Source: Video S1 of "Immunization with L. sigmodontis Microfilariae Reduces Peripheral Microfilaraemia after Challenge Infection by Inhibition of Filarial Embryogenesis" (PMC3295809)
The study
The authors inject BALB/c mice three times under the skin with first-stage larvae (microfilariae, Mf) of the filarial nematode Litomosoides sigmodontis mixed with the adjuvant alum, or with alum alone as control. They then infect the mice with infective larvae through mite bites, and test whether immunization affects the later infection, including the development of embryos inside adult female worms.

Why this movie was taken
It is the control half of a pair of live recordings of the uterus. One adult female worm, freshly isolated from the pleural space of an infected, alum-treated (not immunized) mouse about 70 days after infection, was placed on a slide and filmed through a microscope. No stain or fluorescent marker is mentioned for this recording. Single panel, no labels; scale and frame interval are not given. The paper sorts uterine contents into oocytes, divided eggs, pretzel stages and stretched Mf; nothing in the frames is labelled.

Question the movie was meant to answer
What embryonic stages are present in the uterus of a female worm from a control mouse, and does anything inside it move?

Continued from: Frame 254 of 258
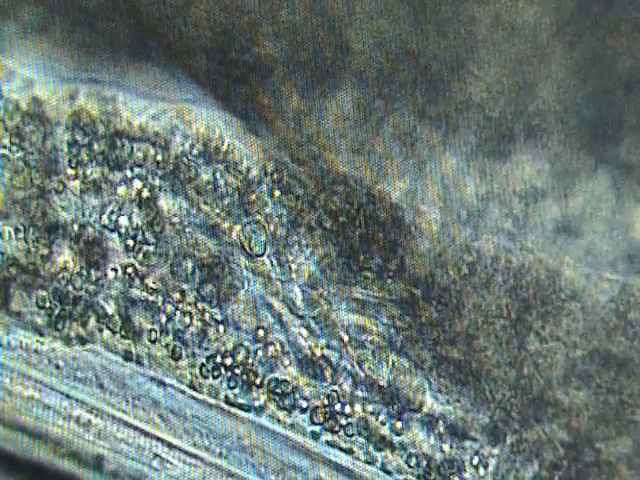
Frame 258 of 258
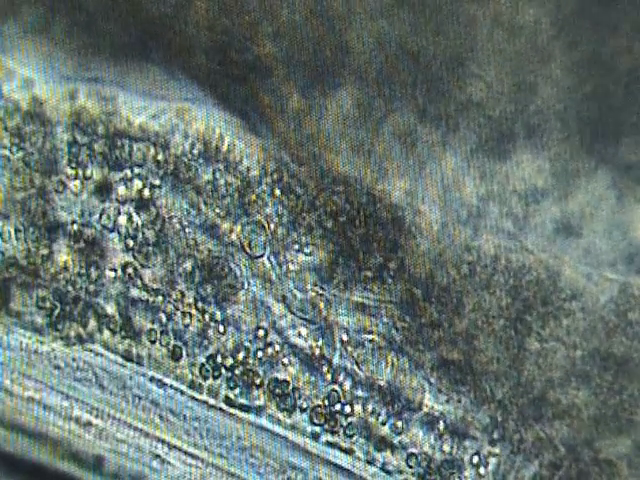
The view of the brood changes once more as the recording ends, now with a clear shift of focus. The steep dark-edged line below the hook opens in one step into a shallow bowl with a rounded border, its bright sliver vanishes, and the long strands farther down break into shorter, bent lines. A stretched microfilaria curling against its neighbours could do this, as could a buckling uterine-wall fold. However, the marginal rings, the granular mass and the body wall all change sharpness in the same step, and the worm's two margins spread slightly further apart, so this last step cannot be separated from refocusing or slight flattening of the worm. The hook stays in place and its outline thins into a nearly closed oval, more like an egg or coiled embryo than an open fold, though a droplet is not excluded.

The stronger evidence for movement lies in the repeated local rearrangements seen earlier beside steady rings. Overall, this control female's uterus appears packed with moving contents, most likely live stretched microfilariae. No larva was traced end to end, so the movie cannot establish which earlier stages are present. I saw no clear transport or birth.

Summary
In filarial females, embryos develop along the uterus from divided eggs to coiled pretzel stages and then stretched microfilariae, which leave through the vulva. Times here are frame numbers, as the frame interval is unknown; the recording starts at frame 34 and shows a new image only every three to seven frames, so apparent pauses carry no biology. This female's body appears densely filled at frame 34, with fine curved lines in a paler pocket. Between frames 34 and 38 those lines rearrange while the body wall and marginal rings stay still. By frame 67 several sites move independently, and a round body with concentric bands is in view; it dissolves soon after 83. Structures then repeatedly bend and straighten: an arch collapses by 93, arcs form a basket at 117 and straighten by 131, and a hooked cap changes shape and is lost between 161 and 184. Live stretched microfilariae flexing their body-wall muscles are the likeliest cause, although moving uterine wall may contribute. From 244 onward, and strongly at 257–258, rings and body wall change too, and the margins spread slightly apart, so refocusing or slight flattening of the worm makes those last steps weaker evidence. I saw no clear transport or birth.

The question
The movie answers this partly. Something inside does move: frames 34–38, 93–117, 117–131 and 147–161 show local changes of shape beside steady rings and body wall, so drift of the whole worm does not explain them. The stages are not settled. Long, smooth, bending strands make stretched microfilariae probable, but no larva is seen end to end, and some strands may be uterine-wall folds. The concentric body (about 64–83) and the granular oval at the hook are the best candidates for coiled embryos or eggs, but oocytes, divided eggs and pretzel stages can be neither identified nor excluded. In the partner recording of one worm from an immunized mouse, rounded, granular divided eggs fill the uterus and only drift slowly with the whole view. That contrast fits a block before larvae become mobile, but one worm of each kind, filmed at an unstated magnification and uterine level, cannot show an effect of immunization.

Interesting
First, the marginal rings keep their places beside moving contents up to frame 243, and are less than half as wide as the concentric body. They may be lipid droplets in or near the body wall rather than eggs; I am moderately confident. A neutral-lipid dye combined with a nuclear stain would separate the two.

Second, a forked apex is present at 93, dissolves by 104, returns by 131 and is present again at 204. This could mark a uterine-wall attachment tugged by larvae, or larvae crossing repeatedly; my confidence is low. Focus stacks and actin staining of the wall could test it.

Third, the hook persists beside moving strands and resolves into a granular oval, bounded below by 220–238 and nearly closed at 258. A granular body is already visible at this spot by about frame 67. It could be a resting egg or embryo, a droplet or a fold; I lean towards an egg or embryo, with low confidence. Focusing through it, with nuclear and lipid stains, would distinguish them.

